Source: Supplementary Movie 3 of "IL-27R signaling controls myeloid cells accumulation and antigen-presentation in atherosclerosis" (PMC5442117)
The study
The authors use atherosclerosis-prone Apoe-/- mice on a Western diet, with or without the IL-27 receptor gene Il27ra, and examine immune cells in the aortic wall.

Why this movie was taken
It is the control (Apoe-/- CD11c-YFP aorta, Il27ra intact) of a pair; the other movie uses an Apoe-/- Il27ra-/- CD11c-YFP aorta. The explanted aorta was incubated for 12 h with CD4+ T cells from Apoe-/- Il27ra-/- mice fed Western diet for 16 weeks, with no antigen added, then imaged live by two-photon microscopy at 37 °C. Green: CD11c-YFP+ antigen-presenting cells (APCs). Red: added T cells labelled with SNARF dye. Blue: not named in this caption; second-harmonic signal from collagen elsewhere in the paper. Single panel, maximum projection along z; the caption places both cell types in the adventitia. Stacks were typically 10 to 20 planes, 10 to 15 µm apart, every 1 min; this movie's exact interval and scale are not given.

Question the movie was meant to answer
How do the T cells and APCs behave in the control aortic wall, and do they contact each other?

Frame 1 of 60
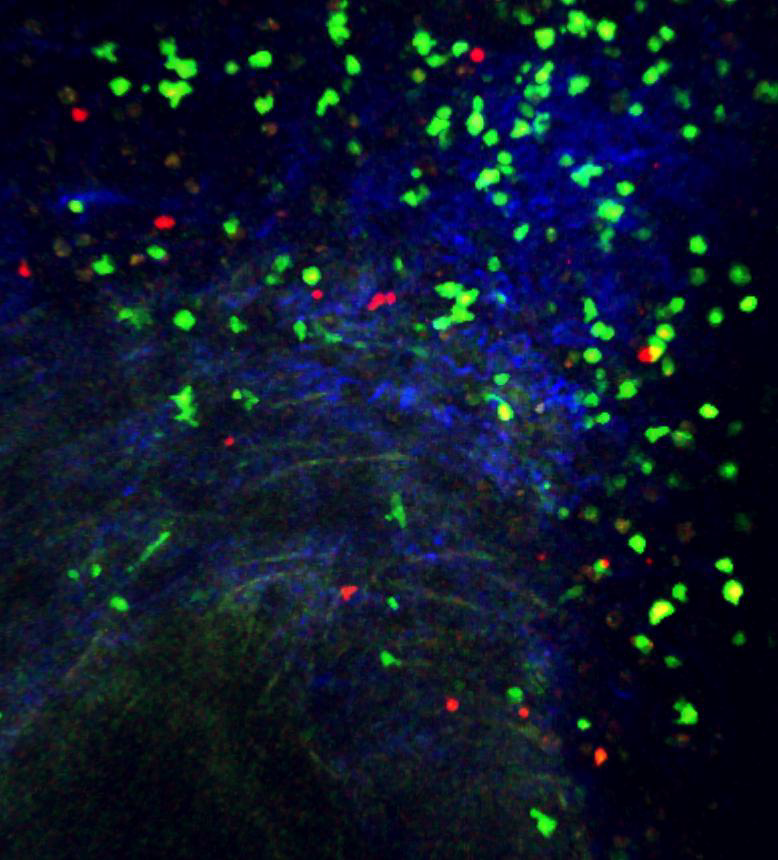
The aortic adventitia, the vessel's outer connective-tissue coat, is serving here as a site where antigen-presenting cells can meet T cells. CD11c-YFP marks dendritic cells and some macrophages, which elsewhere take up antigen and display peptides on MHC class II. A CD4+ T cell that recognises its peptide typically slows and holds contact, and may then be restimulated to make cytokines. No antigen was added, so recognition would have to rely on antigens already in the atherosclerosis-prone wall, for which these T cells from Western diet-fed mice may be primed. The T cells lack the IL-27 receptor, whereas the host aorta retains it, so comparison with the paired movie tests the receptor's role in resident aortic cells.

After 12 h together, YFP+ APCs are abundant (about 110 outlines) and often clustered in and beside the collagen-rich matrix; most are compact, while a few are lobed or elongated. SNARF-labelled T cells are far fewer, about a dozen, scattered and mostly rounded. Most show no overlap with an APC, though some sit close to one. One abuts an APC cluster at the edge of the collagen-rich region, with overlapping signals, and a small SNARF+ body overlaps another APC near the outer edge. These are candidate contacts only, because projection can superimpose cells at different depths. Whether the T cells are crawling or arrested, and whether pairings last, needs the following frames.

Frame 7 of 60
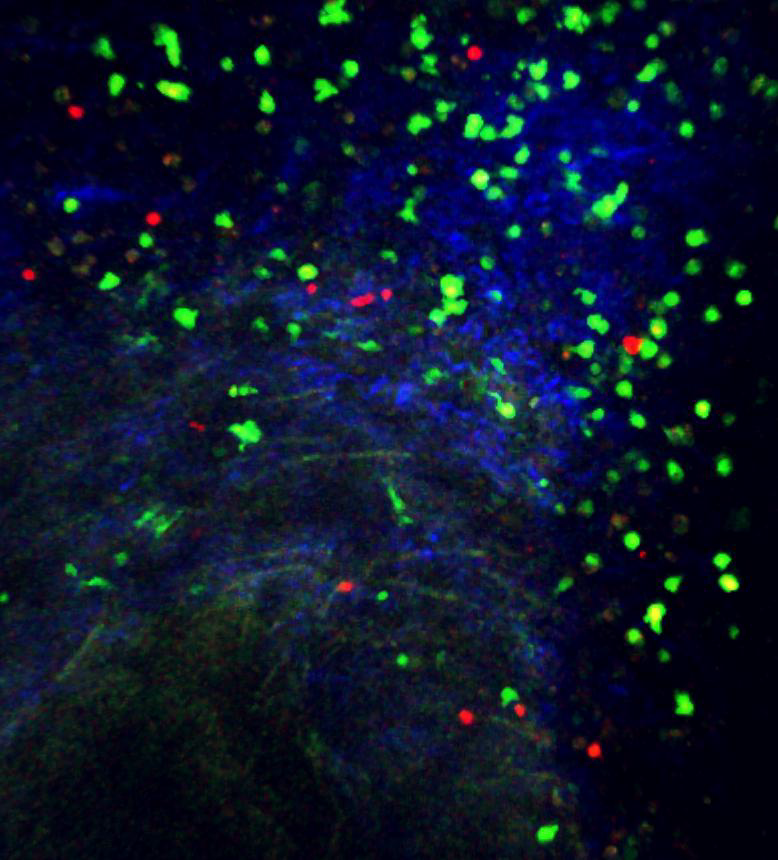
The wall is now showing both brief and sustained T cell-APC encounters, so the cells are not uniformly arrested. In the inner collagen-rich region, one CD11c-YFP+ APC crawls toward a T cell, overlaps it, and continues past. The SNARF signal merges with the APC as they cross, and what is probably the same T cell emerges on the other side, stretched out and about three of its own widths from where it started. Both cells therefore seem to move, in opposite directions. Passing this quickly suggests scanning without stable recognition, or cells crossing at different depths.

The T cell at the APC cluster behaves differently: it stays against an APC throughout while both shift slightly, which strengthens the case for true contact and perhaps recognition of an antigen already in the wall. Two other T cells remain beside largely stationary APCs, so my first note undercounted candidate contacts. By contrast, the small SNARF+ body near the outer edge slides off its APC at once. Several other T cells barely move, one crawls a short way, and one of a close pair elongates and separates from its neighbour. APC clusters also reshape, though most APCs stay in place.

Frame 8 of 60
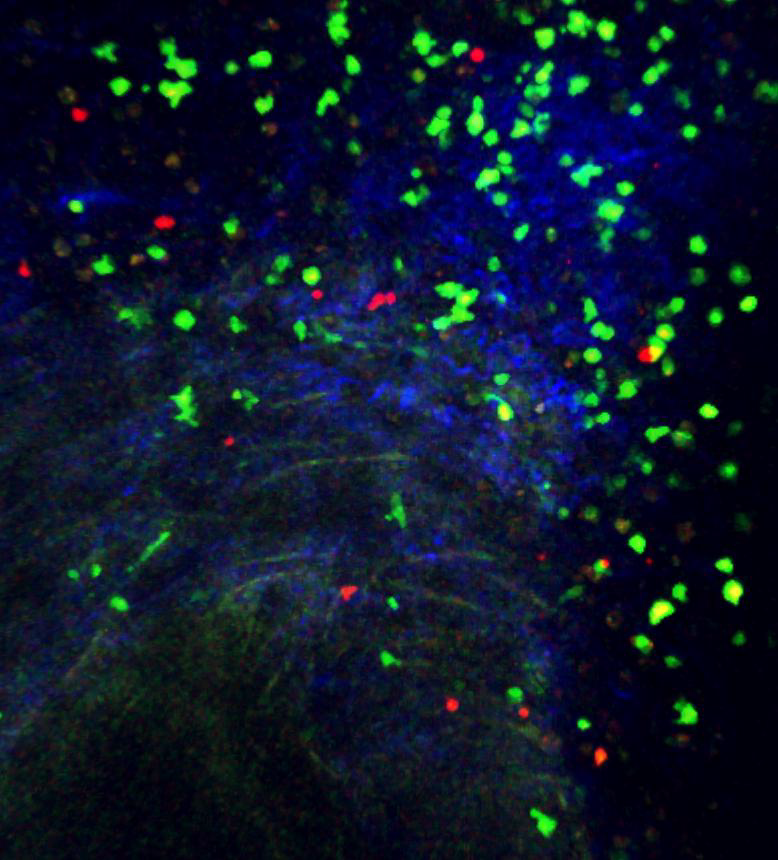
The wall shows no new state here: this frame is an exact repeat of the first one, so every T cell and APC is back at its starting position and shape. The closer overlap at the APC cluster, the APC and T cell apparently changing sides in the inner region, the rejoined T-cell pair and the SNARF+ body over an APC near the outer edge are all the opening arrangement, not events.

The biological reading therefore stays where frame 7 left it: the inner APC has passed its T cell, the outer-cluster T cell is still against an APC, and nothing in this step speaks for repeated scanning, mechanical coupling or engulfment.

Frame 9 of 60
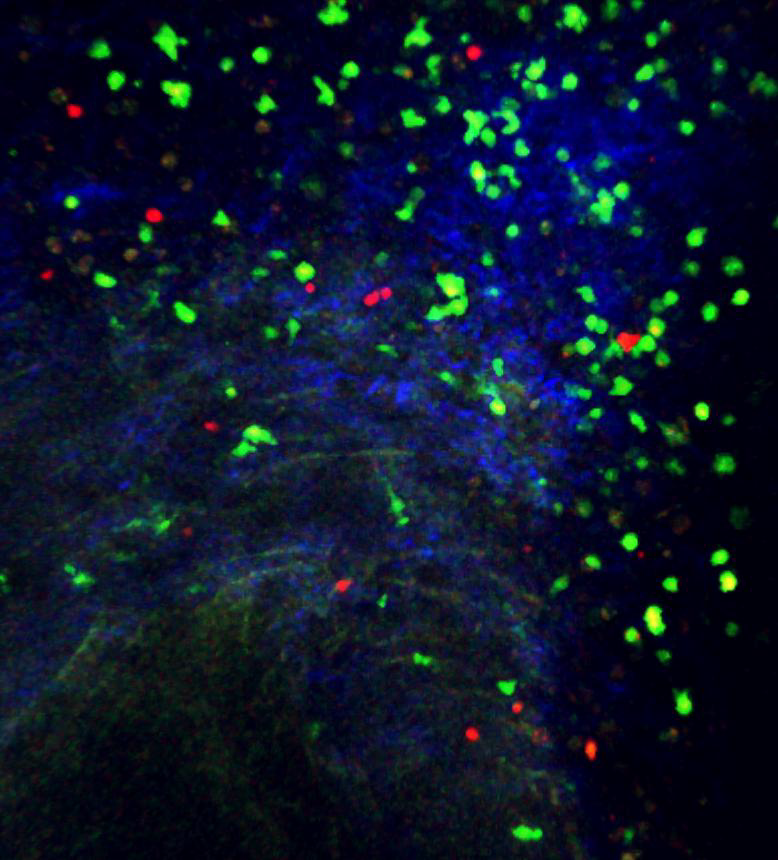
The T cell at the APC cluster is spreading between partners, so it is motile within the cluster rather than locked in place. Compared with frame 7, it loses its small remaining overlap with the first APC and broadens into a wedge between that APC and dimmer YFP+ material on its other flank, while the first APC stays beside it. This shape fits a T cell touching more than one APC, perhaps serial scanning with weak antigen signals, although depth is unresolved.

In the inner collagen-rich region, the APC that passed its T cell remains on the far side and spreads into two lobes, leaving a gap of two or three T-cell widths. The encounter has ended for now, with no sign of either cell holding the other. The T-cell pair that had separated closes up again. Two T cells still sit beside near-stationary APCs, while two others crawl clearly, one deep in the collagen-rich region. Several APCs also move or change shape, one of them approaching a T cell on the adventitia's other side, so APCs help determine who meets whom.

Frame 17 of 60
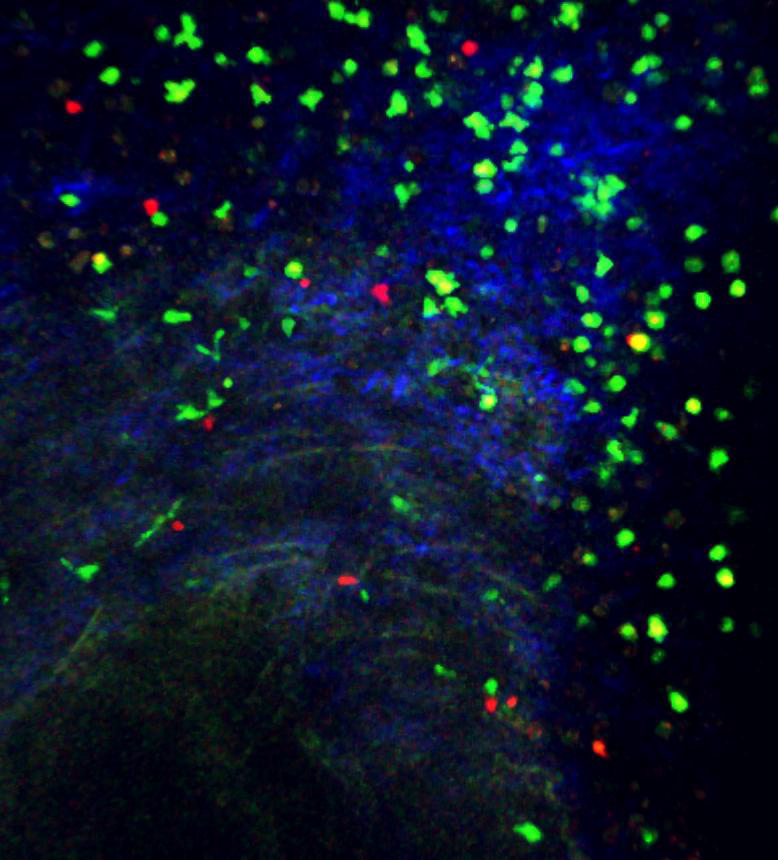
T cells and APCs are now pairing at more sites, and both partners do the moving. At the outer cluster, the T cell slides back over its CD11c-YFP+ partner until their overlap rises from almost none to more than four fifths of the T cell. Its SNARF signal stays as large and nearly as bright beneath the YFP, so the T cell is whole; it may be crawling over or under the APC, or the APC may be wrapping it, and separation later would argue against engulfment. Near the adventitia's other side, a T cell crawls up to an APC and its signal merges in the same way, while close by an APC crawls up to another T cell and touches it. Deep in the wall, another T cell crawls until it sits beneath an APC beside a second T cell.

In the inner region, the T cell moves about one width while the APC reshapes, sweeps back across it with brief overlap and ends up on the side it first came from. This second pass looks like an APC probing a slow T cell. Another T cell has come to lie beside an APC stretched along the matrix. The long-paired T cell stays beside its APC, consistent with adhesion or recognition of local antigen, and the close T-cell pair has merged into one outline, perhaps by T-T contact.

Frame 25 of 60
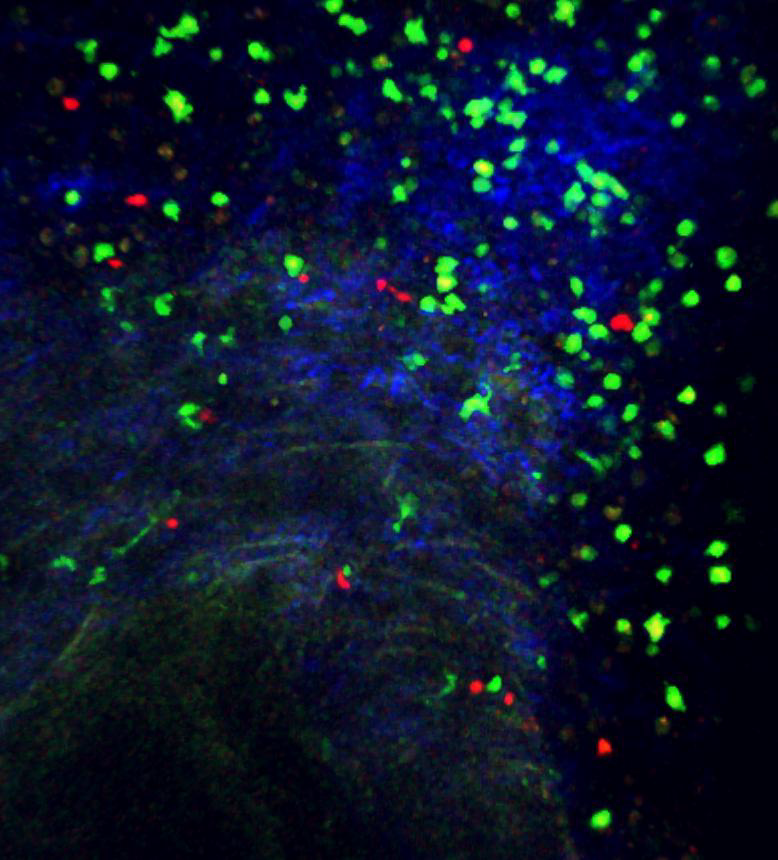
T cells are now sliding out from under APCs intact, so the engulfment I raised at the outer cluster looks unlikely. There the overlap falls from more than four fifths to none while the SNARF signal keeps its full size, and the T cell ends beside its CD11c-YFP+ partner. The merged cell on the adventitia's other side also emerges, flattened beneath its APC. Both fit crawling over or under an APC, with projection superimposing the two signals, and suggest serial scanning rather than firm arrest.

Other encounters both end and form. One T cell elongates as it and its neighbouring APC move apart, while another stays beside its near-stationary APC. Deep in the collagen-rich region, a small APC moves around a T cell that bends into a crescent against it, favouring real contact. Nearby, a T cell shifts around its APC and ends between two APCs. The merged T-cell pair separates again, one stretching toward an APC cluster, so that T-T association was transient. Such mixed contact times may reflect weak or scarce antigen, but adhesion alone could also explain them.

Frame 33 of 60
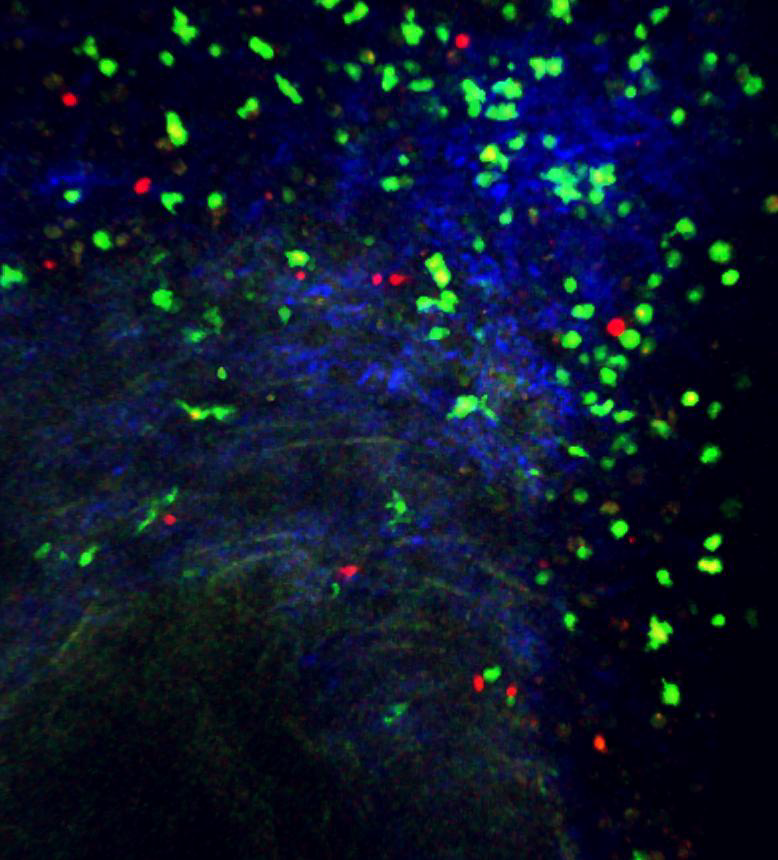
T cells are still mixing brief scanning with longer pairings. The flattened T cell that had emerged from under its APC now crawls steadily away across several cell lengths, leaving the APC nearly in place. That contact did not end in stable arrest, which fits weak or absent antigen recognition there. Deep in the collagen-rich region, the crescent-shaped T cell slides past its small CD11c-YFP+ partner, stretches out, and ends with the APC on its other side and a narrow gap between them.

Other contacts persist. The inner-region T cell shifts back over its APC, then hardly moves while the APC changes from compact to long-armed and covers much of its SNARF signal. Their repeated re-engagement suggests more than chance crossing, although depth is unresolved. The outer-cluster T cell rounds up and remains beside an APC. Another APC stays between two T cells while a neighbouring APC crawls away, showing that APC motility also changes which partners are available. Local antigen or adhesion could hold these pairs together.

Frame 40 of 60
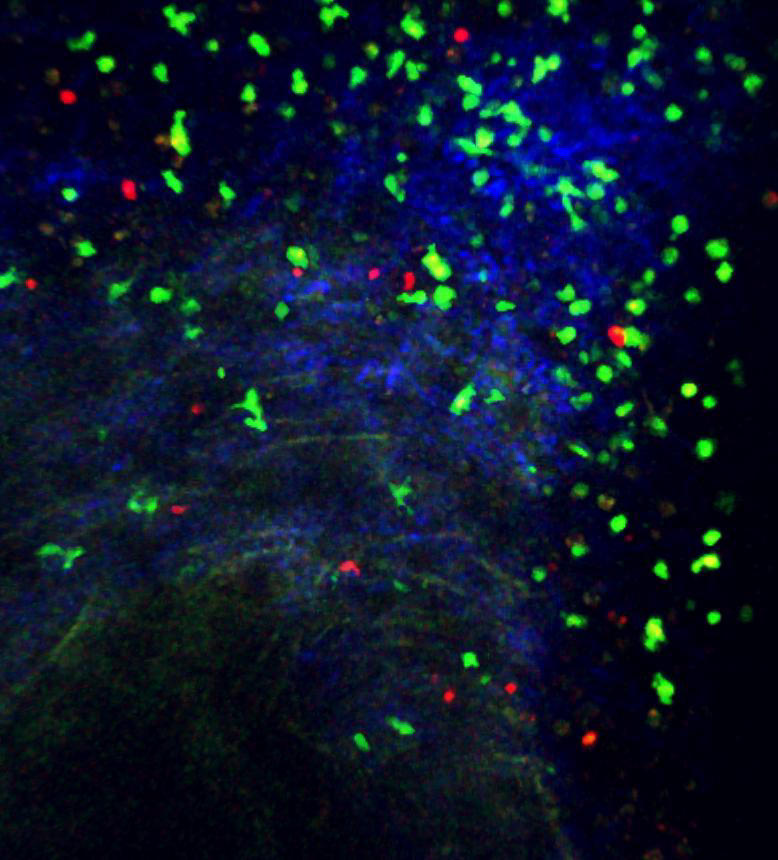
Several pairings are now dissolving while others form, and APC movement ends at least one of them. In the inner region, the CD11c-YFP+ APC stretches into a rod with the T cell at its trailing tip, then detaches and moves off several cell lengths, extending arms. The T cell, rounded and fully visible again, stays nearly in place. It was therefore not firmly bound, which weakens my reading of their re-engagement as specific; it may be a poorly motile cell that the APC repeatedly probed.

The T cells flanking one APC also lose their partner: one crawls off early while the APC moves the other way. Meanwhile, one of the close T-cell pair reaches an APC cluster and turns lengthwise against it, and the outer-cluster T cell presses back onto its neighbouring APC with renewed signal overlap. The long-paired T cell still abuts its APC. This turnover fits serial scanning with few durable contacts, held probably by adhesion or sparse local antigen.

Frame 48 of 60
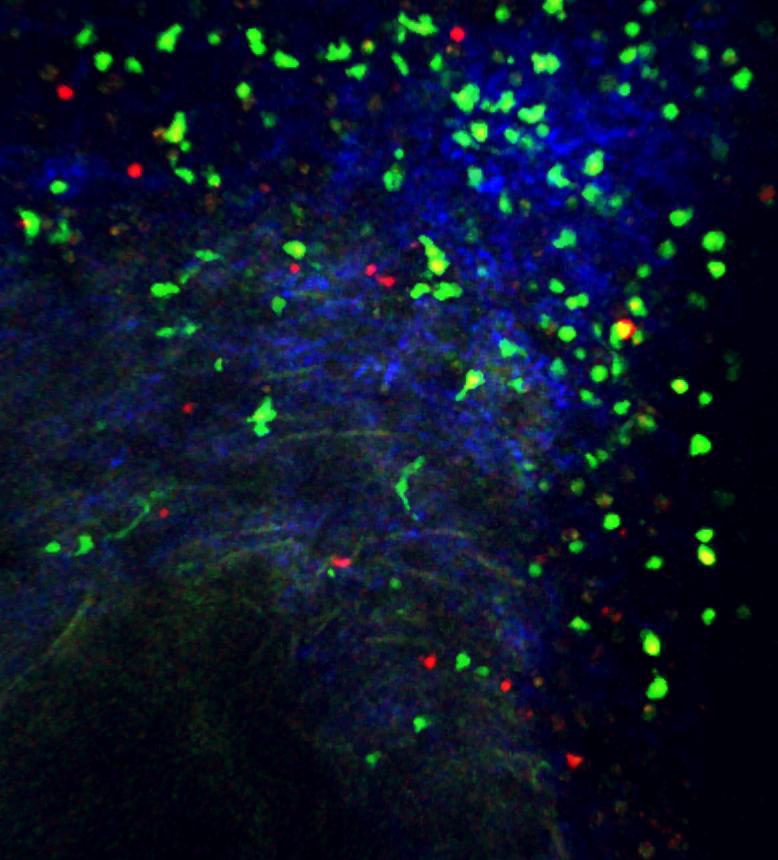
T cells are still scanning APCs, and the outer-cluster T cell now works its way around one partner rather than parting from it. It slides from one flank of the CD11c-YFP+ cell, beneath it in projection, to the opposite flank, then moves back over it with strong SNARF-YFP overlap. Staying close while repositioning fits a motile contact, held by adhesion or weak antigen recognition, more than a fixed synapse.

The T cell that had turned lengthwise against an APC cluster stretches, pulls away and rejoins its former T-cell neighbour, so that contact was brief. Deep in the wall, another T cell elongates close to an APC, then crawls past it. On the adventitia's other side, a T cell meets an APC, overlaps it, and moves to the edge of view; a SNARF signal, perhaps the same cell, then lies over that APC again.

APCs also reach out: the one beside a T cell in the inner collagen-rich region draws into a longer, thinner process still ending near that T cell, perhaps sampling along the matrix. The T cell abandoned earlier barely moves beyond drift even without its APC. It had shifted about three widths in its first encounter, so it is probably resting now rather than unable to move. The long-paired T cell remains beside its APC, now with a slight gap.

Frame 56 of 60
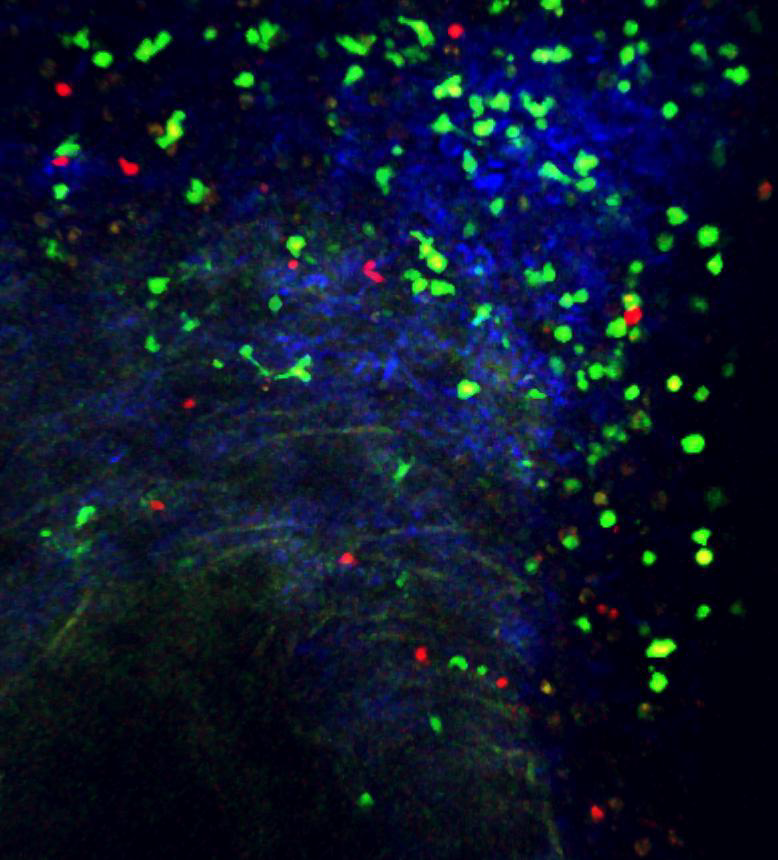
T cells and APCs are still forming and breaking contacts, and some partners now move together. On the adventitia's other side, a T cell and an APC stay overlapped while they migrate several cell lengths past a second APC, ending with the T cell flattened beneath its partner. Travelling as a pair favours adhesion over chance crossing.

In the inner collagen-rich region, the APC process that had long lain beside a T cell thins and breaks up or leaves the imaged depth, but a short YFP+ piece stays against the T cell, which lengthens slightly. This was a lasting association rather than a brief probe. Another APC moves through the matrix and extends a long arm ending in a bulb, with no clear T cell attached, so such reaching need not be directed at T cells.

At the outer cluster, the T cell slides out of its strong overlap and ends, full-sized, wedged among APCs, further evidence for a motile contact. A SNARF+ cell along the outer margin, nearly still before, begins crawling away with no APC beside it. The long-paired T cell stays beside its APC, while the close T-cell pair merges into one outline again.

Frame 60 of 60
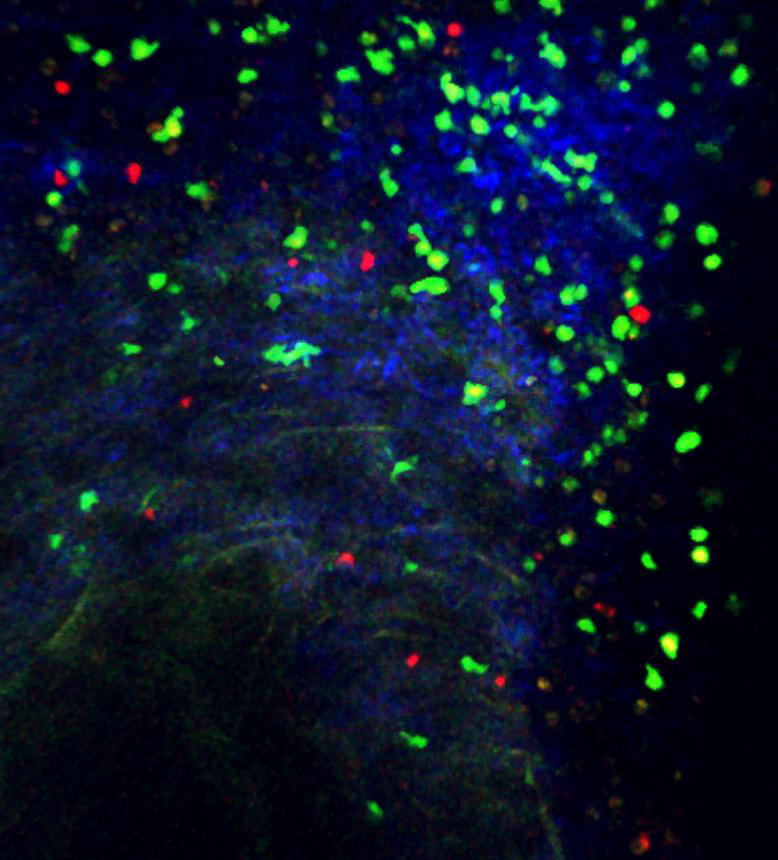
The aortic wall ends the movie still in active surveillance: T cells and APCs keep exchanging contacts without settling into widespread arrest. On the adventitia's other side, the flattened T cell emerges and rounds up as the overlapping CD11c-YFP+ APC shifts to its flank, leaving them side by side. At the outer cluster, the T cell stretches and slides outward but remains close to its APCs. The SNARF+ cell on the outer margin, probably one T cell throughout, crawls several more cell lengths with no clear YFP+ partner, so motility persists without APC contact.

The branched APC retracts its long arm, bulb included, into a compact, ruffled body. In the inner matrix, the T cell left with a short YFP+ piece still touches it.

The long-paired T cell barely moves, but a narrow gap persists, supporting prolonged proximity more than continuous contact. Other rounded T cells are just as still with no APC beside them, so immobility alone does not show antigen recognition. Overall, repeated scanning and a few lingering pairs fit adhesion or sparse local antigen; this control alone cannot show the receptor's role.

